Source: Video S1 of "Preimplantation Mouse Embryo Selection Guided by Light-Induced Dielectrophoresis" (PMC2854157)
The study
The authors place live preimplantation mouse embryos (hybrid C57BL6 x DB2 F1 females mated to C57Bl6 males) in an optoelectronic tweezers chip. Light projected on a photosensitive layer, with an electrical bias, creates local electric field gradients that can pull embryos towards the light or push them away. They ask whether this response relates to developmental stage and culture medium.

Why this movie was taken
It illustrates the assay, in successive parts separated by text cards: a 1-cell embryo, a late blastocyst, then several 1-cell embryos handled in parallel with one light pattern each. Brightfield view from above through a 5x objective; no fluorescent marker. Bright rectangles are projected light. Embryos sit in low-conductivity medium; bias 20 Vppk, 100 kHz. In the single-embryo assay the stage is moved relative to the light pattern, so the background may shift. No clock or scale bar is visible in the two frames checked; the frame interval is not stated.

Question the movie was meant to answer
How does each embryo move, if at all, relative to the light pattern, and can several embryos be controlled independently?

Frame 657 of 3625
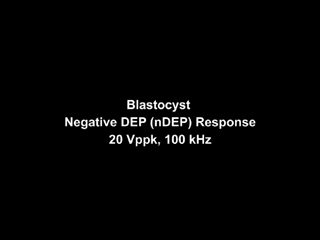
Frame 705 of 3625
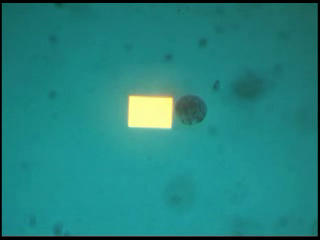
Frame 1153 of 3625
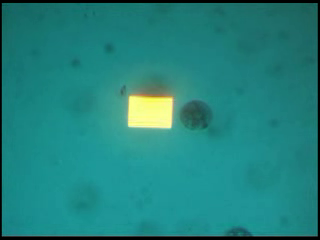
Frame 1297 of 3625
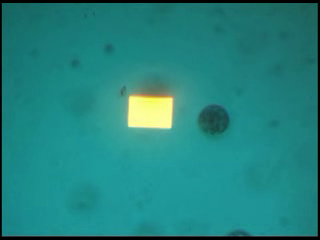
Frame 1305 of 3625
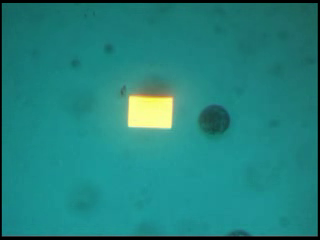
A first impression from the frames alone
The repelled blastocyst spins continuously beside the light. Seen: a dark surface mark crosses the embryo, vanishes and returns every 70-90 frames near the edge (it is low on the side away from the light at both 1087 and 1153), about an axis roughly parallel to the light edge. This is several times faster than rolling on the passing chip would need. Established: mammalian cells can spin beside light spots in such chips, and the cause is debated. Inference: a field-phase torque on a layered, fluid-filled embryo, an uneven distribution of inner cell mass and cavity, or a light-driven flow roll turns it. Spin rate could then read dielectric structure independently of attraction or repulsion. The background mentions only translation.

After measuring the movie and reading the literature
Repelled mouse blastocyst spins beside the light
In the one late blastocyst filmed in an electric-field chip, the embryo pushed away by a light pattern also spins steadily, about seven turns in the clip, several times faster than rolling could explain, and it slows when it is farther from the light.

First, what is missing: one blastocyst, no bias-off period, no tracers, no inert spheres. The cause of the spin is therefore untested.

What is seen is solid. The clip was made to show that a late blastocyst is pushed away from light; the embryo also spins throughout. I fitted its outline in each kept frame and compared surface texture in its own frame. The same face returns after each turn, with median correlation 0.85 against 0.38 for mismatched phases, although the tails overlap. A dark surface mark alternates between lower left and lower right, seven passes each. About seven turns occur around an axis roughly parallel to the light edge.

The first reader's timing holds near the edge, at 70 frames per turn. The added result is that the rate follows distance: 70 frames at a 4-5 pixel gap, 91 at 11-12, faster again on re-approach, then 119 at about 20. The slow-down and recovery argue against simple run-down.

Rolling does not explain it. In 22 of 22 sampled frames the surface moves 4.8 to 10.7 times faster than the embryo travels over the chip, and spin goes on while the chip pauses or stands still. Against a clean reading, spin and travel speed rise and fall together, so distance is not fully separated from translation. Three of three unlit zygotes do not turn. One zygote just outside an edge held its polar body facing the light for about 50 frames, but it had turned earlier while dragged; it differs in stage and force, so it is only a partial control.

My inference is a torque from the lit, biased edge. An electrical torque on a shelled, lossy body leads (50%); a fluid roll at the edge is a serious rival (35%), predicting the same axis and decay. Which face moves away could not be resolved. Uneven inner cell mass alone would not drive steady turning.

In the text I read, all three figures and both supplementary figures, the paper reports only attraction, repulsion and speed; late blastocysts were left out of speed analysis as too sticky. Text S1 was not available. The kind of event is known: Chau and colleagues described cells self-rotating beside projected light, with distance dependence, repelled rotating lymphocytes and the idea that spin identifies cells (PMC3540069). What is left as new is one embryo doing it, unremarked, in an earlier movie. Whether spin reads embryo structure is open.

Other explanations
1. Electrothermal or electro-osmotic flow roll at the edge, 35%. For: same axis and decay; Chau 2013 invokes counter-rotating electrothermal flow around images; a second round object at the lower border also shifted slightly after the stage stopped, cause unknown. Against: low light intensity, below 1 W/cm2; no drifting particles seen, weak because no tracers are known to be present.
2. Rolling or shear from chip movement or repulsion, below 5%: too slow in 22 of 22 sampled frames and spin continues with the chip still.
3. Uneven inner cell mass and cavity as the sole cause, about 5%: a fixed asymmetry favours a preferred orientation, not steady multi-turn spin. Stalls within a turn were not well resolved.
4. Artefact (loop, focus, compression), below 1%: gap and background change independently of the cycle, and 3 of 3 unlit zygotes give 0.98-0.99 by the same measure.
5. Other or mixed, about 5%.

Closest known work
PMC3540069 (Chau et al. 2013, passages opened), the nearest. Same: photoconductive a-Si chip with projected light, 20 Vpp and 100 kHz among settings, mammalian cells self-rotating in the dark beside the image about an axis perpendicular to the field, rate depending on distance, lymphocytes rotating while repelled below 40 kHz, and the proposal that spin reads cell type and dielectric properties. Melan-a cells turned at 90 rpm at 20 Vpp, 100 kHz; repelled macrophages did not rotate. Differs: small single cells, lower conductivity (0.37 mS/m), no embryos. Left as new: the same kind of spin in one mouse blastocyst, in a movie published three years earlier, unremarked. Not opened, abstract openings only: PMC9229272 (ODEP self-rotation speed extraction), PMC10968096 (rotation by electro-osmotic vortices), PMC10537415 (zebrafish embryo electrorotation with shell model). Liang's earlier yeast and Ramos cell work is known to me only through Chau. My searches found no report of a spinning mammalian blastocyst in such a chip, within open PubMed Central titles and abstracts.

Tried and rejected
Threshold segmentation merged the embryo with passing background debris; replaced by a circular edge fit. A spherical-warp test for direction and tilt was dominated by static shading and after mean removal gave peaks of both signs: no direction claimed. Zygote tip angle was unstable and not used. Simple row-shift direction estimates disagreed between rows (-0.5 to +2.5 px per 7 frames). A search for drifting particles found only the embryo, a second round object at the lower border and display noise; this does not exclude flow. Two zygote montages failed or were too small.

